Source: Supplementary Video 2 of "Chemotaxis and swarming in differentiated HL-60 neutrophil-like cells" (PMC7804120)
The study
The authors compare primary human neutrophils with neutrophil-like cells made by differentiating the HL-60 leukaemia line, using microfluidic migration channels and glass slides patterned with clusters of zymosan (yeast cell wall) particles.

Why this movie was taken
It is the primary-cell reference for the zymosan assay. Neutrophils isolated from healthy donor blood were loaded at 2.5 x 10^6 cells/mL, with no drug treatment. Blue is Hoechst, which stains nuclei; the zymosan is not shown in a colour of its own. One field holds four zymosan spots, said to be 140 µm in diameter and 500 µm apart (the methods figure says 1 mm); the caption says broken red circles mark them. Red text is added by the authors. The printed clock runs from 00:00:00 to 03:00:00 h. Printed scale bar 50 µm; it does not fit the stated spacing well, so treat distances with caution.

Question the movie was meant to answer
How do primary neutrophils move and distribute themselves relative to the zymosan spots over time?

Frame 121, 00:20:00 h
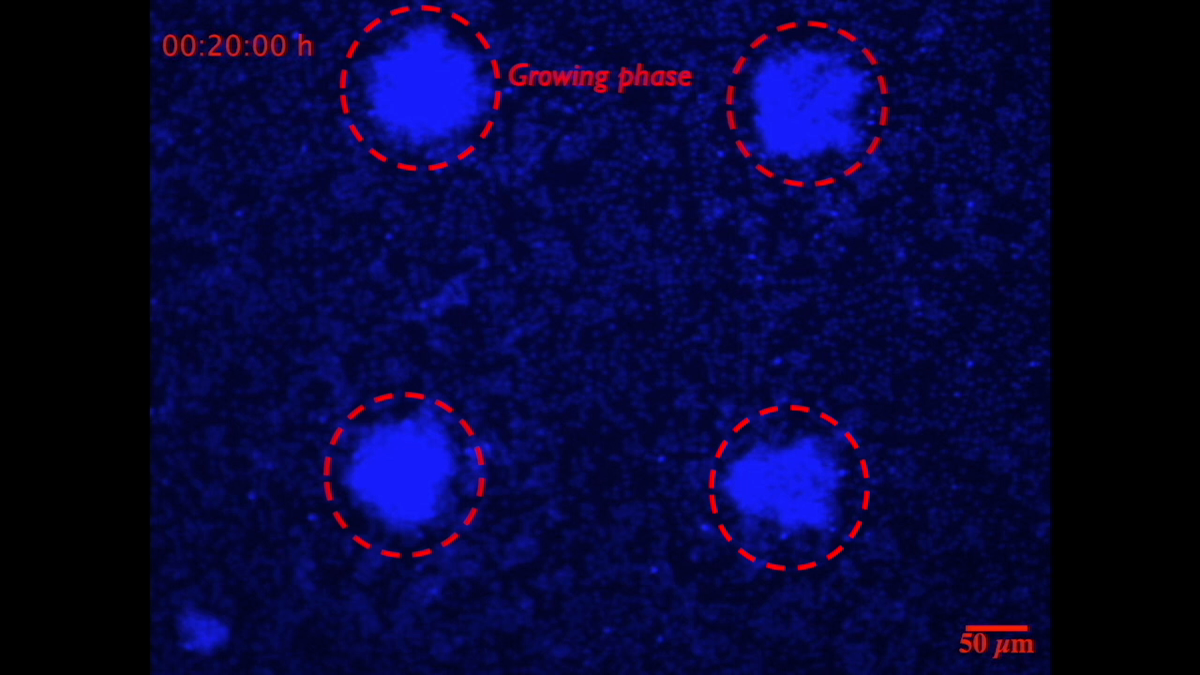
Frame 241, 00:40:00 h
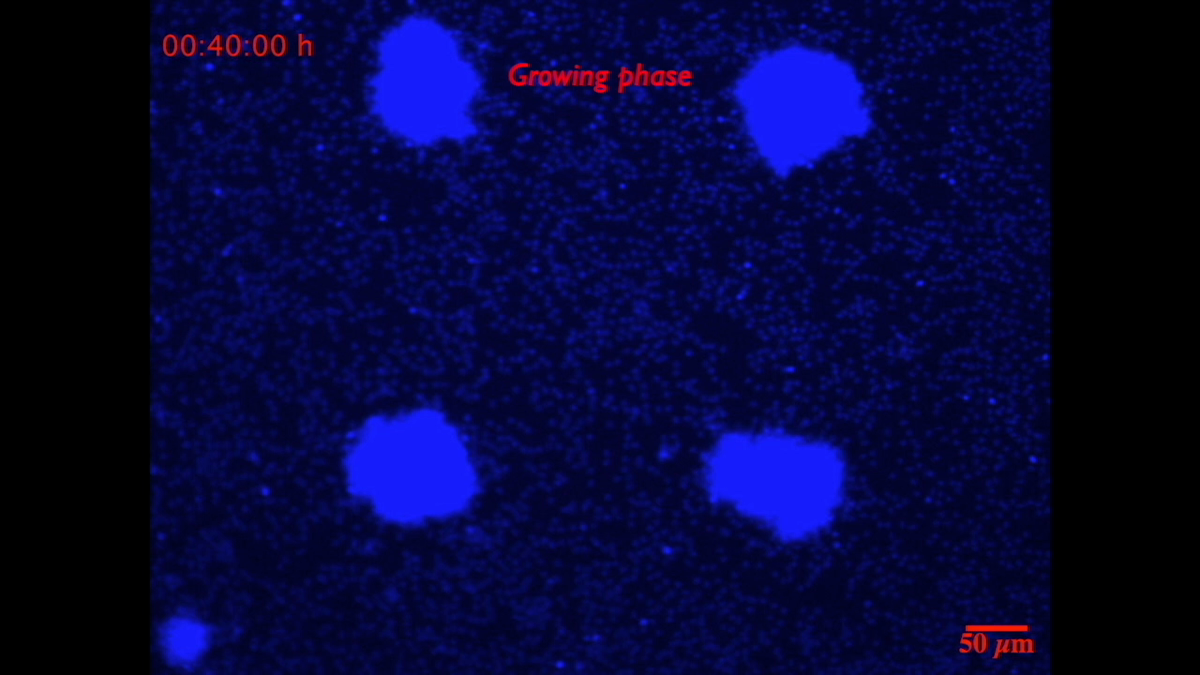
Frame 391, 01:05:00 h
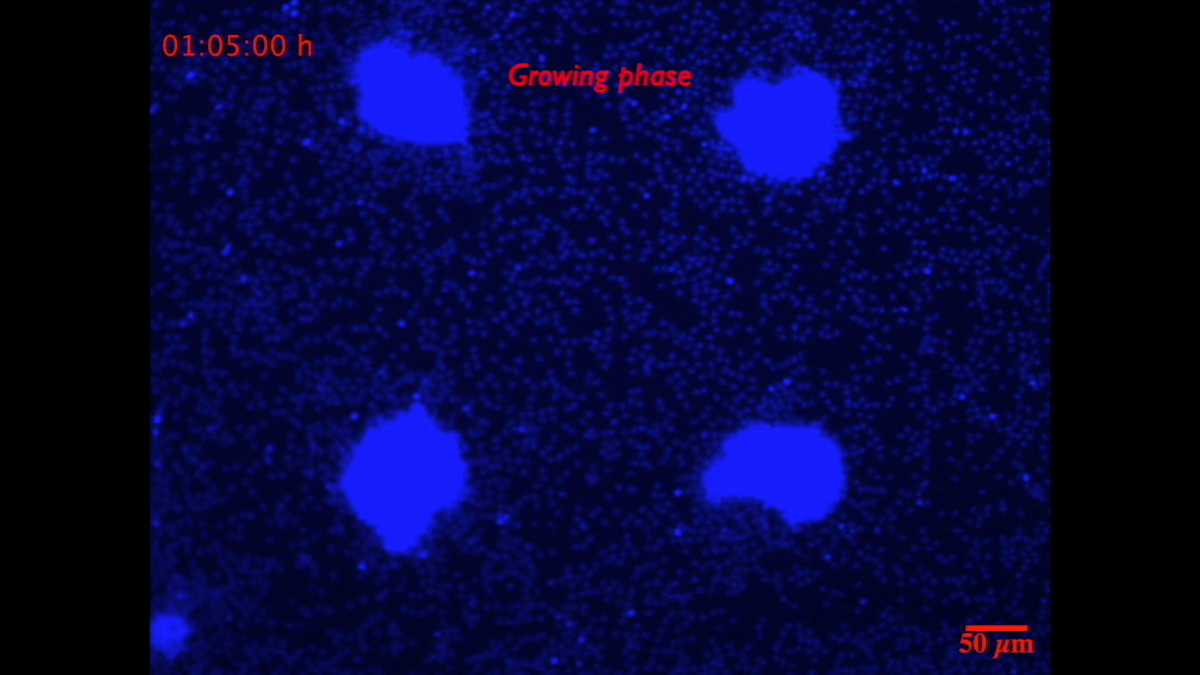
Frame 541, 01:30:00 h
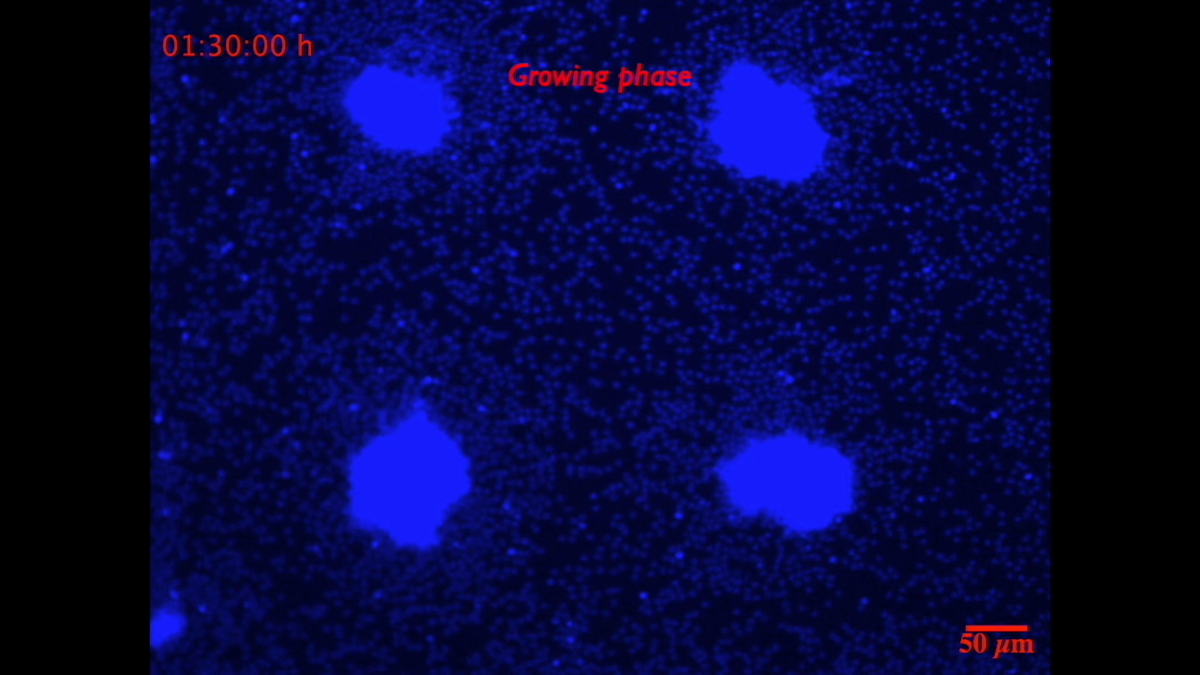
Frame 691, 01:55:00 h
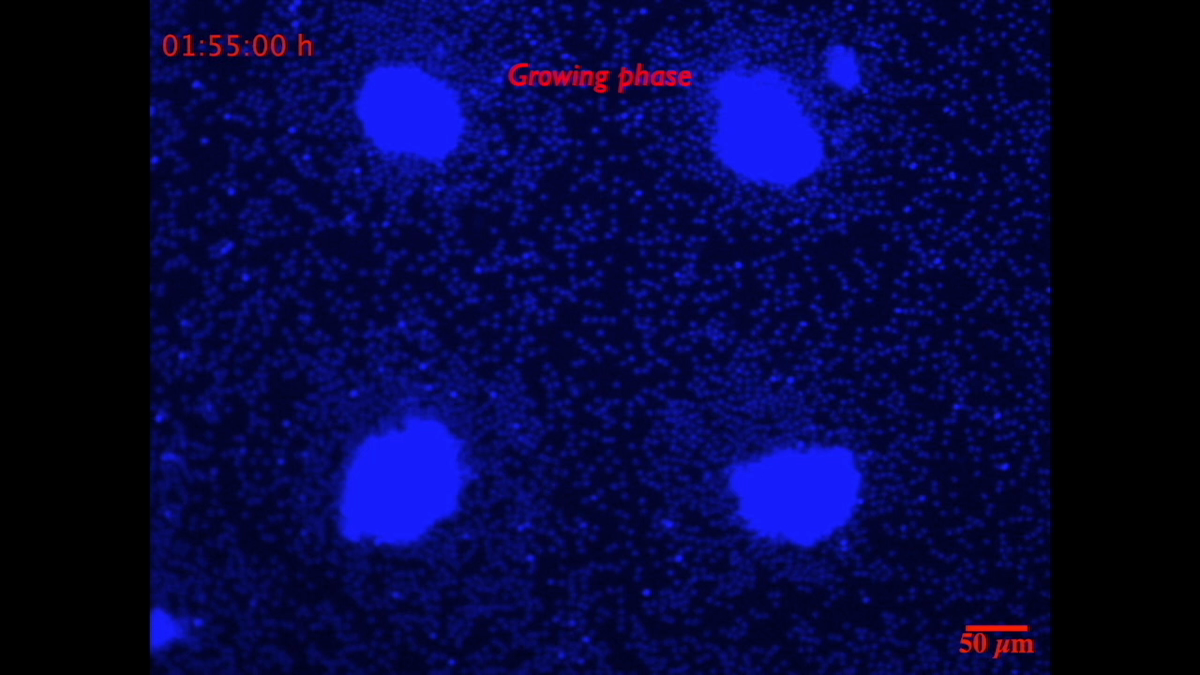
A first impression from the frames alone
Swarms migrate unequally off their targets, one far enough to overhang the outline. Seen: by eye, the former ring moves furthest, toward the array interior. The other swarm in its row moves less, in a partly similar direction. The swarm nearest the off-target cluster moves a little, and the last barely moves. Scattered bright nuclei shift much less, so uniform stage drift cannot explain the differences. Inference: a cohesive neutrophil mass can translate over or off an immobilised target, through uneven addition and loss at its edges, net traction, or dragging of zymosan. If the zymosan stays put, a footprint measured inside a fixed circle would under-report such a swarm.

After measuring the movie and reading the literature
Neutrophil swarms shift unequally off their targets
In one three-hour movie, the packed neutrophil clumps on four yeast-wall spots shifted relative to one another, and one of the four ended with about a third of its outline outside the circle drawn around its target; what moves it, and whether the yeast material moved too, is untested.

One of four swarms clearly leaves the circle drawn for it; the cause could not be tested. Labelled zymosan, z-sections and unsaturated tracking are needed and are absent, and stage position is weakly checked before 55 minutes.

Neutrophils gathered on all four spots and filled them by 20 minutes. From the first half hour to the last, the top-right swarm shifted 52 px, nearly half its diameter, top-left 34, bottom-left 26 and bottom-right 10. Top-right finished with about 30% of its outline outside the circle; the other three finished at 5% or less. At the stricter thresholds it vacated about 60% of its 30-minute ground, against 4% for bottom-right; at the loosest threshold its figure is 37%.

Stationary nuclei show no meaningful drift after 55 minutes. Within that secure window, however, centroid shifts were 15-25 px in all four swarms, without the first reader's ranking. The ranking therefore leans on the 20-55 minute period, where nuclei match poorly. What survives any shared drift is relative motion: 11-32 px about the four-swarm mean. Motion toward the array interior is clear in 1 of 4.

What happens at the edges is seen: one side retreats and the other advances. Top-right necks and a small cluster parts from it, with separate nuclei on the emptied ground. I favour lopsided loss and gain of cells. Bodily movement, or dragging of zymosan, remains possible because area is conserved as both edges shift, and the saturated body hides internal flow. Surrounding brightness did not predict direction.

A fixed mask would matter for this swarm: at 160 minutes it covers 9,940 px, 6,552 of them inside the circle. This is hypothetical; nothing read shows the authors measured area that way.

Replication is lacking. There is one primary-cell image movie. The dHL-60 movie's swarms moved 5-22 px from 60 to 180 minutes, overlapping the primary cells, with different segmentation and fibronectin coating stated only for HL-60-like cells. The paper's own primary swarm in Fig. 5a stays near mid-crop.

The paper reports area, index and speed, not swarm position. The nearest opened work describes individual neutrophils leaving and re-routing between clusters. Displacement of a lasting swarm from a printed target was not found, in a limited search of open papers read partly by keyword. The finding is a modest caution about fixed outlines, with an open mechanism.

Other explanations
1. Cohesive bodily movement, or dragging of adsorbed zymosan: about 0.25. For: both top-right edges move together at constant area; zymosan is only adsorbed to a poly-L-lysine/ZETAG print and washed. Against: nothing specific; the deciding test, labelled zymosan or internal tracking, cannot be run here.

2. Stage shift before 55 min contributing to absolute displacement and ranking: about 0.1. For: weak early matching. Against: it cannot produce relative motion between swarms or the changes after 55 min.

3. Zymosan off-centre in the circle, swarm settling later on the real spot: about 0.08. For: no zymosan channel. Against: early rings and fills sit centred in the circles.

4. Leaning or defocused tall mass, or glare: about 0.07. For: widefield, no z-sections. Against: nuclei resolved on vacated ground; net shift stable over three thresholds.

5. Pull by denser surrounding cells: not supported. The halo was brightest on the upper side in most windows, including round the nearly still swarm, while three swarms moved down.

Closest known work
Nearest opened: PMC9038224 (review, keyword passages). Same: neutrophils leave clusters and re-route to others in transient swarming in mouse tissue. Differs: individual cells, not the position of a lasting swarm against a printed target. Left as new: the measured footprint shift, 1 of 4 swarms overhanging its circle.
PMC7184738 (opened, passages): human swarms on printed Candida clusters, areas outlined by hand; no position found in passages read.
PMC10777075 (opened, keywords): late-phase swarming on chip; no displacement passage found.
PMC8152805 (opened, keywords): bioparticle arrays; none found.
PMC12077783 and PMC8786814 (not opened, abstracts): models of drifting cohesive cell clusters, not neutrophil swarms.
Seven searches returned no report of swarm displacement from a fixed target; reading was partial.

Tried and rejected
Shared drift or rotation after 55 min: excluded. Linking frames before 55 min to later ones by stationary spots: failed. Threshold: net shift stable, but vacated area of top-right is not (0.37 at 150, 0.59-0.64 above). My earlier contrast with dHL-60: withdrawn, since shifts overlap in the same window. My earlier claim that the ranking is free of early drift: withdrawn. Off-target cluster, 38 px left: cut by the field edge. Halo density: no support. Peak tracking in movies 6-8: jumped between clusters. Green channel: no usable texture in the body. Persistence against a random-walk model was not tested. Micrometres avoided because scale bar and stated spacing disagree.

